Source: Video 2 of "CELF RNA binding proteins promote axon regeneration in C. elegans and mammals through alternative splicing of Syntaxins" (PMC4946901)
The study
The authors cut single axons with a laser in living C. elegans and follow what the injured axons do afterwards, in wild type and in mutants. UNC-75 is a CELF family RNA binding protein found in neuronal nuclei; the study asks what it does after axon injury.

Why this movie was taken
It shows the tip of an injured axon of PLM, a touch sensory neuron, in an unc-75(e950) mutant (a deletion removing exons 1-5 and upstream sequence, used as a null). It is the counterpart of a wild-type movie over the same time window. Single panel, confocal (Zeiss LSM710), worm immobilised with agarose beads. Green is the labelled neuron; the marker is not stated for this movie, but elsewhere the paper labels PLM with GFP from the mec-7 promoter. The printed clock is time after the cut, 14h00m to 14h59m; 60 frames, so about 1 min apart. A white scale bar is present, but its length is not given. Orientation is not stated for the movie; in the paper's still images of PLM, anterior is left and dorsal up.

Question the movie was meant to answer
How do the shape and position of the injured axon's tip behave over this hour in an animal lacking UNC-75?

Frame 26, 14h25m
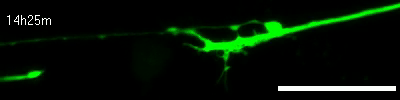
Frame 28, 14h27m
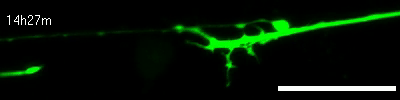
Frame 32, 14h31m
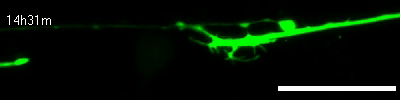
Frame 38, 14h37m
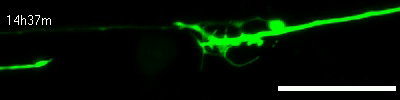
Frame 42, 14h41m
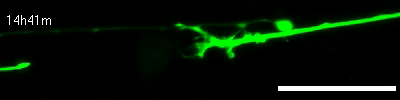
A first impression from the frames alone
A persistent outgrowth site repeatedly builds and loses branches, many hooking toward the cell body. Frames: a ventral process forms at about 14h21m and branches by 14h25m. Backward hooks follow from about the same site at 14h31m, 14h37m to 14h38m and 14h44m to 14h48m, each lost or shortened within minutes. The stem is lost by 14h54m, but new processes arise there up to 14h59m. The tip makes its own backward hook at 14h48m to 14h50m. Inference: a patch of membrane or cortex stays primed although the processes do not last, like a second growth cone competing with the tip. The backward turn could mean misread guidance, an obstacle ahead, or adhesion to the axon's own track. Some wild-type side branches also slant backward, so specificity is open.

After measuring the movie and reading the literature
Injured nerve keeps re-sprouting from one area
In one worm lacking UNC-75, a small area just behind a stalled nerve tip repeatedly puts out and shortens thin branches, three of which bend back toward the cell body, but one normal regrowing nerve also shows lasting side spots and backward branches, so this looks like ordinary growth-cone exploration.

What cannot be tested here comes first: there is one animal per genotype and no actin or polarity marker, so neither a primed patch nor an effect of UNC-75 on branch shape can be shown.

In this unc-75 null animal the injured PLM axon stays in place for the filmed hour while its end keeps changing shape. The first reader saw one ventral spot behind the tip that repeatedly grows and loses branches, some hooking toward the cell body.

An active area is really there. After registering on the dorsal ball and straightening the shaft, ventral signal lies in a 30 px window in 40 of 40 frames from 21 to 60, centred 50-61 px ahead of the ball up to frame 50. Further back the shaft is nearly empty. Three backward hooks are clear, at frames 31-32, 37-40 and 45-49, out of about seven episodes by eye.

Several results go against the stronger wording. Processes leave about this place already at frames 11-17, pointing forward. After frame 50 the origin lies about 10 px nearer the cell body. Directions are mixed, 13 posterior, 15 transverse and 8 anterior among traced site processes; those near the tip are mostly forward, 15 of 20. The tip's own hook at frames 39-43 curls forward. A stub is always present, so memory after full loss is not shown.

The other movies weaken specificity. The advancing wild-type axon has a spot with ventral processes in 28 of 28 frames 12-39, several slanting backward, and an older swelling that fires intermittently to the end. The unc-64 axon has a side site occupied in 60 of 60 frames, mostly by one stable backward twig. Lasting spots and backward branches are thus not particular to unc-75. The longest smooth hooks look more marked in the mutant, but that was not measured across genotypes.

A fixed ventral obstacle is unlikely, because other processes from the same area pass deeper than the hooks. The hooks stay separate from the shaft, which speaks against simple self-adhesion.

The simplest account, about 70% likely and inferred, is a side lobe of a stalled growth cone whose filopodia turn over. The paper reports dynamic, unproductive filopodia in unc-75 and shows the curved processes in Figure 1D without comment. Localised, labile branching is known in developing axons, such as branch hot spots in the fly and short-lived shaft protrusions in zebrafish. What is left as new is a description of one area in one axon.

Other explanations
Tests needed but not possible here come first: an actin or polarity marker, site ablation, and many axons per genotype. None exists in these movies.
1. Primed membrane or cortical patch as something beyond a growth-cone side lobe (about 15%). For: signal in 40 of 40 frames 21-60. Against: continuous occupancy means memory after full loss is not shown; origin shifts about 10 px after frame 50; no marker; wild type also has lasting spots.
2. Fixed obstacle turning processes back (about 3%). Against: from the same area processes run to 38 px (frame 27) and 36 px (frame 58) depth, beyond the 19-28 px of the hooks. A barrier in another focal plane, or a moving one, is not excluded.
3. Misread guidance specific to unc-75 (about 5%). Against: directions mixed (13/15/8), tip-rooted processes mostly anterior (15 of 20), and wild type has backward processes. For: the longest curved hooks are in the mutant.
4. Adhesion to the axon's own track (about 5%). Against: hooks run parallel to but separated from the shaft. In wild type some ventral processes reach the dim ventral neurite (frames 23, 29-31), so contact with another neurite is possible there.
5. Motion or focus artefact (about 2%). Against: clustering survives registration with a strain check.

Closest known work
Nearest, opened: PMC4946901 (source; keyword passages): same axon and movies; reports dynamic, unproductive filopodia in unc-75. Left as new: only the map of one area's repeated outgrowth and three backward hooks, in one axon.
PMC3990184 (opened, passages): fly DCN axons form branches at 'hot spots' along the shaft, with excess growth then pruning and mostly dynamic filopodia. Same: localised, high-turnover branching. Differs: development, another species, stereotyped spots, no injury.
PMC3549987 (opened, passages): zebrafish motor axons; short-lived shaft protrusions, stabilised in plexin A3/turnout mutants, and branches restricted to the distal shaft. Differs: development; no recurring site.
PMC8714070 (opened, passages): cultured mouse hippocampal neurons; branches from lamellipodia or growth-cone splitting are at high risk of collapse within hours. Differs: culture, longer time scale, no recurrence test.
PMC4946881 (Insight; opened): keyword search for growth cone, branch and filopod gave no match.
PMC4381785 (not opened, abstract only): actin patches seed neuronal filopodia; a candidate mechanism only.
Paused growth cones leaving later branch sites is recalled from established knowledge; searches 22, 28 and 30 did not retrieve a paper to test it.

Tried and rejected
Even spread of origins along the shaft: not supported by the registered kymograph; no formal randomisation test was run, and the window was chosen after seeing the data. Fixed ventral obstacle at hook depth: not supported. Consistent backward guidance: not supported. The automated tracer fails on many wild-type frames because the thin shaft drops out of the 'core' (path lengths above 100 px); wild-type roots at x 100-140 (16 posterior, 19 transverse, 17 anterior) are the most usable and still noisy, so they are not compared with the mutant. Wild-type claims rest on the fixed-offset kymograph and direct viewing. The tracer also misses visible processes in the mutant (none in frame 22 although one is seen), so its tally is a rough sample. Hook frequency was not compared between genotypes. Pixels are used because the movie's bar length is not stated.

